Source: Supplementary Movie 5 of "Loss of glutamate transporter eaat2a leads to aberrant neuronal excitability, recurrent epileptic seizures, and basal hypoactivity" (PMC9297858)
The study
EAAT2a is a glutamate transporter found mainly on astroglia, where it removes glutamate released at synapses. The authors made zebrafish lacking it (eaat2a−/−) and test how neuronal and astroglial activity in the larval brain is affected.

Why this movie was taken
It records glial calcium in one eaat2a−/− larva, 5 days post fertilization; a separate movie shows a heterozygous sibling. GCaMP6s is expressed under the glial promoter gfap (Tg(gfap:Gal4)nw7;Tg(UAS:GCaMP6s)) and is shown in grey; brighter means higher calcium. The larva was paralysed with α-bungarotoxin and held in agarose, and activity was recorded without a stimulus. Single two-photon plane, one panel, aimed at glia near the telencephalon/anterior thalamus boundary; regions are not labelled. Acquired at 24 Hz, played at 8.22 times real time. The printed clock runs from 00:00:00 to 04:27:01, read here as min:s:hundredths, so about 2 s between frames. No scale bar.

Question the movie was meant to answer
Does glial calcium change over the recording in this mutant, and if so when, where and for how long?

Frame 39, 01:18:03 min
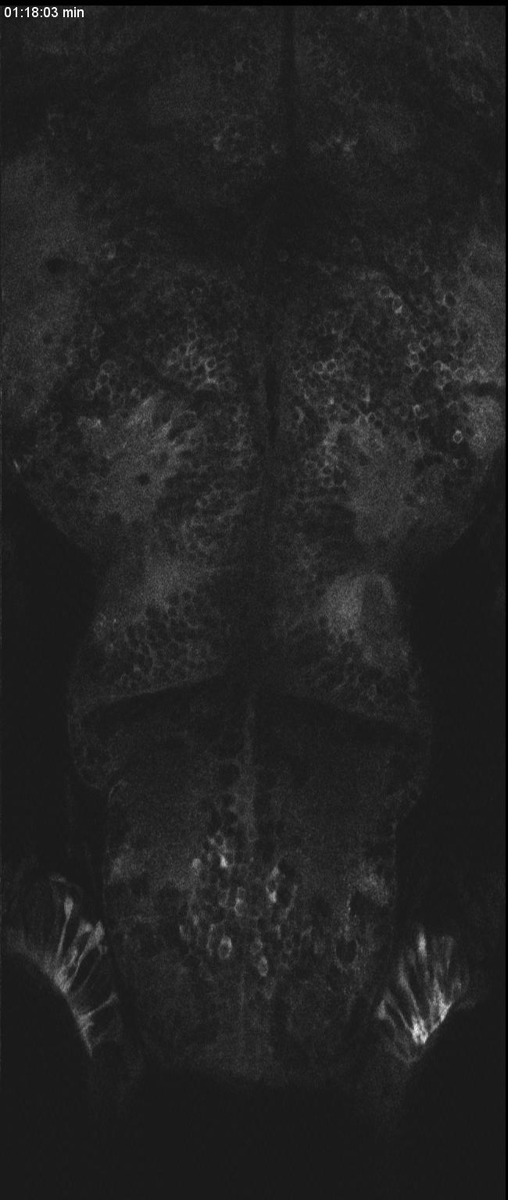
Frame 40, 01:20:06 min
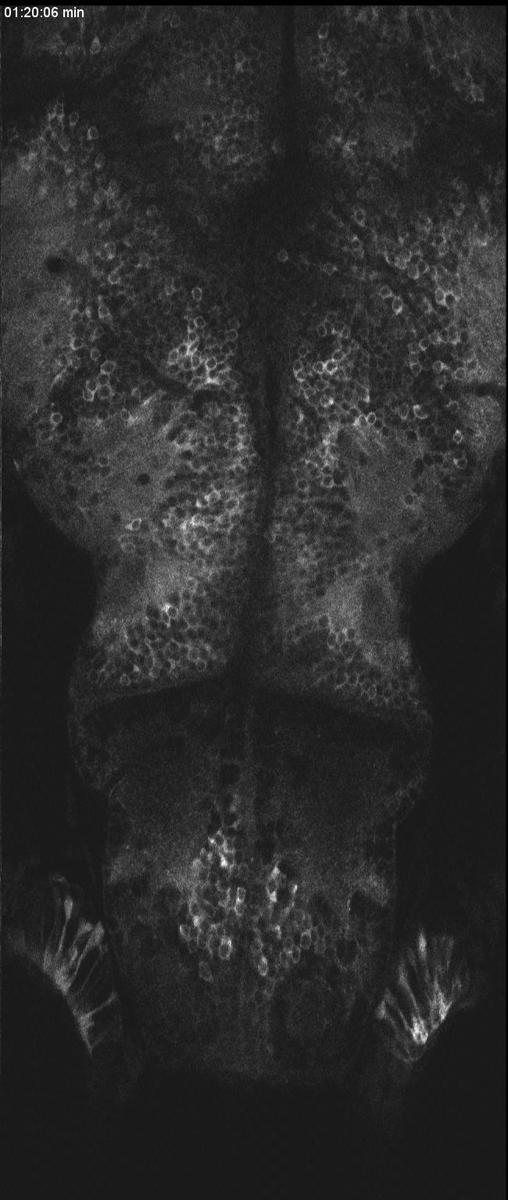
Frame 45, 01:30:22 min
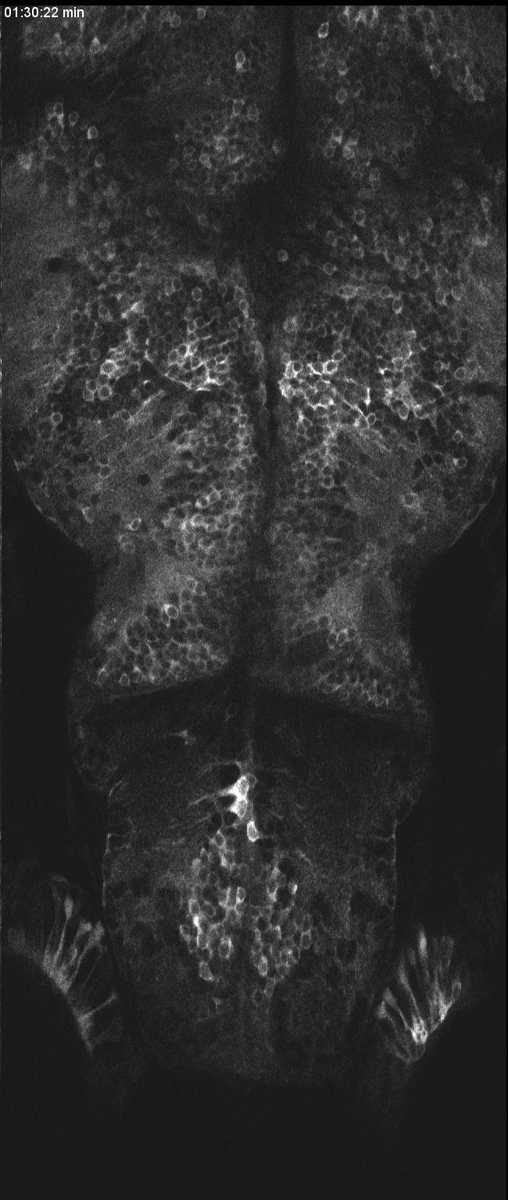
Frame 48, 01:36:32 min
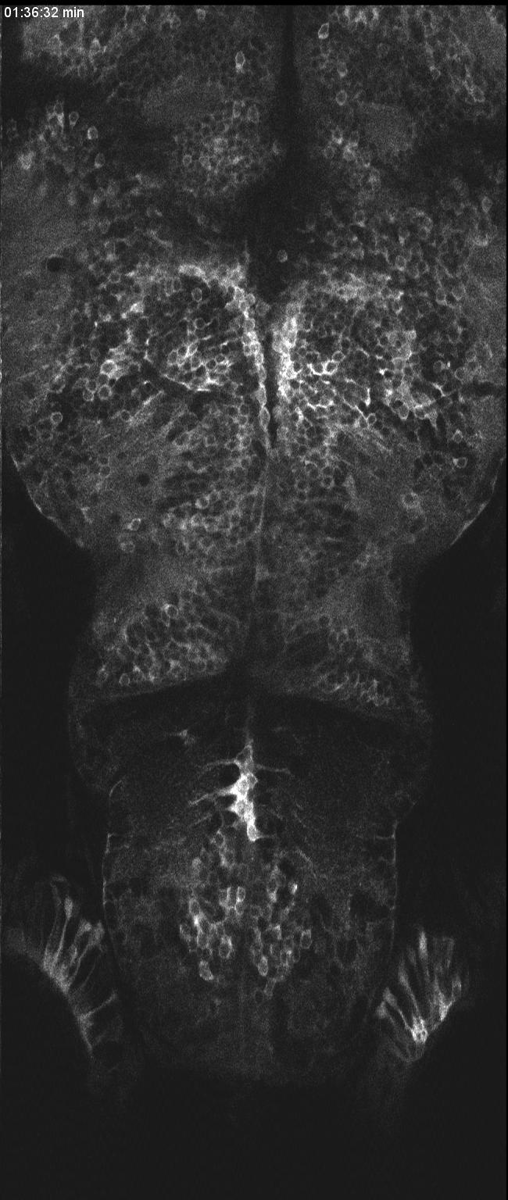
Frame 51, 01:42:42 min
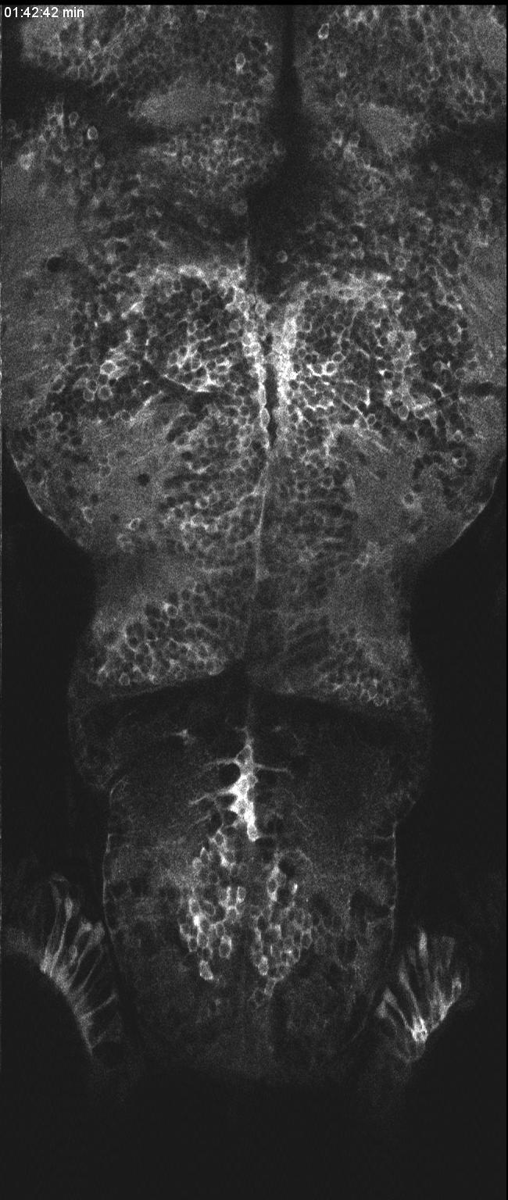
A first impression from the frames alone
The event has two steps: a near-simultaneous surge, then a slower bilateral rise travelling from rear to front. Seen: midbrain, thalamic and rear-brain signal rises within about 4 s of 1:16, partly subsides, then rises again in order: rear brain about 1:39, midbrain 1:43-1:45, telencephalon 1:51, olfactory end 1:55-1:59. The second rise fills neuropil more than cell bodies and reaches telencephalic neuropil that the surge had skipped. The two steps probably have different mechanisms. Inference: synaptic discharge followed by a spreading-depolarization-like wave, renewed firing, or calcium filling fine glial processes. The near-equal timing on the two sides is awkward for a wave diffusing from one focus, unless it starts at the midline or outside the plane.

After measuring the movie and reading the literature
Mutant fish seizure comes in two brain-wide stages
In one seizure of one zebrafish larva lacking a glutamate transporter, calcium first surges across most of the hind- and midbrain within about four seconds, partly fades in many areas, and then rises again from hindbrain to nose end over about twenty seconds; the cause of the second rise, and how much of the signal is glial, are untested.

What is untested comes first: there is one event in one fish, no electrical recording of it, and no separate neuronal and glial label. The mechanism of either step cannot be settled from this movie.

The two-stage form is real in that event (1 of 1). Within two to three frames of 1:16, hindbrain, midbrain, thalamus and a medial telencephalic cluster brighten together. Midbrain and thalamic neuropil then lose a quarter to over a half of that rise and telencephalic neuropil about half, but the dip is regional: only 43% of midbrain/thalamic and 28% of hindbrain active pixels fall by over 20%, and the whole-frame mean does not fall. A second rise is steepest at about 101 s in hindbrain, 105 s in midbrain, 107 s in thalamus and lateral tectum, and 119 s at the front of the telencephalon; 6 of 7 region pairs match left and right in the same frame, lateral telencephalon being the exception. Drift, saturation, repeated frames and display scaling do not explain it.

The movie is not a pure view of glia. The first surge lies in packed ring-shaped cell bodies and neuropil while midline strips stay dark, the line is known to overlap with neurons away from the ventricle, and the paper analysed only ventricular cells. That the surge is mainly neuronal is an inference from shape. Midline cells form a third, slower component.

The second rise is between a wave and a set of jumps. Timing is bimodal and medial telencephalon jumps with hindbrain. Against that, increments correlate between neighbours but weakly or negatively between distant regions, as a travelling process would give. Staged recruitment is my first choice at about 50%, seizure-triggered spreading depolarisation second at about 30%. The paper's slow telencephalic LFP deflections of >10 mV fit the latter, but were high-passed at 0.1 Hz and matched by PTZ seizures.

Movie 3, another mutant with a neuronal sensor, repeats the late rear-to-front forebrain rise but not the midbrain dip: the midbrain is saturated and its halo shows no re-rise. Movie 4, the heterozygous control, shows no event; Movie 2 was not measured.

The paper already reports late forebrain recruitment and plots a two-phase forebrain trace in Fig 4e; Fig 5c shows ventricular glia with single onsets. A hindbrain-to-telencephalon wave is known after cardiac arrest. What remains new is the dip and re-rise outside the forebrain, in one event. DC recordings at two sites with separate neuronal and glial sensors would test the cause.

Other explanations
1. Seizure followed by spreading depolarisation (~30%). For: order, bilateral sweep, estimated speed ~1.2 mm/min, correlations falling with distance, slow decay, and the paper's telencephalic LFP deflections of >10 mV with an iGluSnFR surge (Fig 3g,i). Against: bimodal timing, slope reversal and the hindbrain/medial telencephalon coincidence; LFP was band-passed at 0.1-1000 Hz so a DC shift was not measured; PTZ seizures gave comparable LFP deflections. Near-simultaneous onsets do not exclude it: generalised seizures in rats start SD at several sites within 20-40 s.

2. Calcium filling fine glial processes, or a glial wave, as main source of the parenchymal second rise (~15-20%). For: midline glia do climb late; cell types are not separated. Against: the posterior telencephalic midline cluster rises ~20 s before the surrounding neuropil while the anterior midline strip rises after it; neuronal GCaMP shows the late forebrain rise.

3. Focus shift, motion, display scaling, spliced frames (<2%). Against: drift <2 px, flat background, no duplicates, midbrain falling while midline rises in the same frames.

4. A wave entering from outside the plane. Not testable in one plane; could give the near-equal timing of the two sides.

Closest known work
Nearest: PMC9297858 (source; passages and figures opened): same fish line; late forebrain recruitment reported and a two-phase forebrain trace plotted. Left as new: the partial dip and re-rise outside the forebrain, with the separate slow midline component, in one event.

PMC6707163 (passages opened): same gfap line, PTZ seizures; telencephalic neurons recruited later; neuronal overlap of the line outside the ventricle; no two-step form in the passages read.

PMC5583756 (passages opened): neuronal calcium wave hindbrain to midbrain to telencephalon in larvae after cardiac arrest (15/26 fish); same order, different cause, no seizure surge first in the passages read.

PMC6424556 (passages opened): PTZ seizures spread front to rear (30 events, 7 larvae), the opposite order.

PMC13607438 (passages opened): rat generalised seizures start SD nearly simultaneously at several sites; electrophysiology.

PMC8044138, PMC10445687, PMC10809036 (abstracts only): seizures with spreading depolarisation or terminal waves.

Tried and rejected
A single constant-speed front: r = 0.90, but residuals ~2 s and segment slopes from 19 to 75 px/s with a sign change on the left at the border. Synchronous bursts across the whole brain: coincidence of hindbrain and medial telencephalon at f49-50, but distant increments correlate weakly or negatively overall, so only partly supported. K-means of traces: uninformative, normalising inflated outliers. First timing of Movie 3 used a wrong time base and was redone (170 s long). Glare in Movie 3: the first forebrain step falls off with distance from the midbrain and appears off tissue too (4-9 against 20-24 levels at the front row), so it may be partly glare; the later sweep is far larger on tissue (167 against 1-2 well off tissue). Midbrain re-rise in Movie 3: halo shows none. Movie 2 not measured.

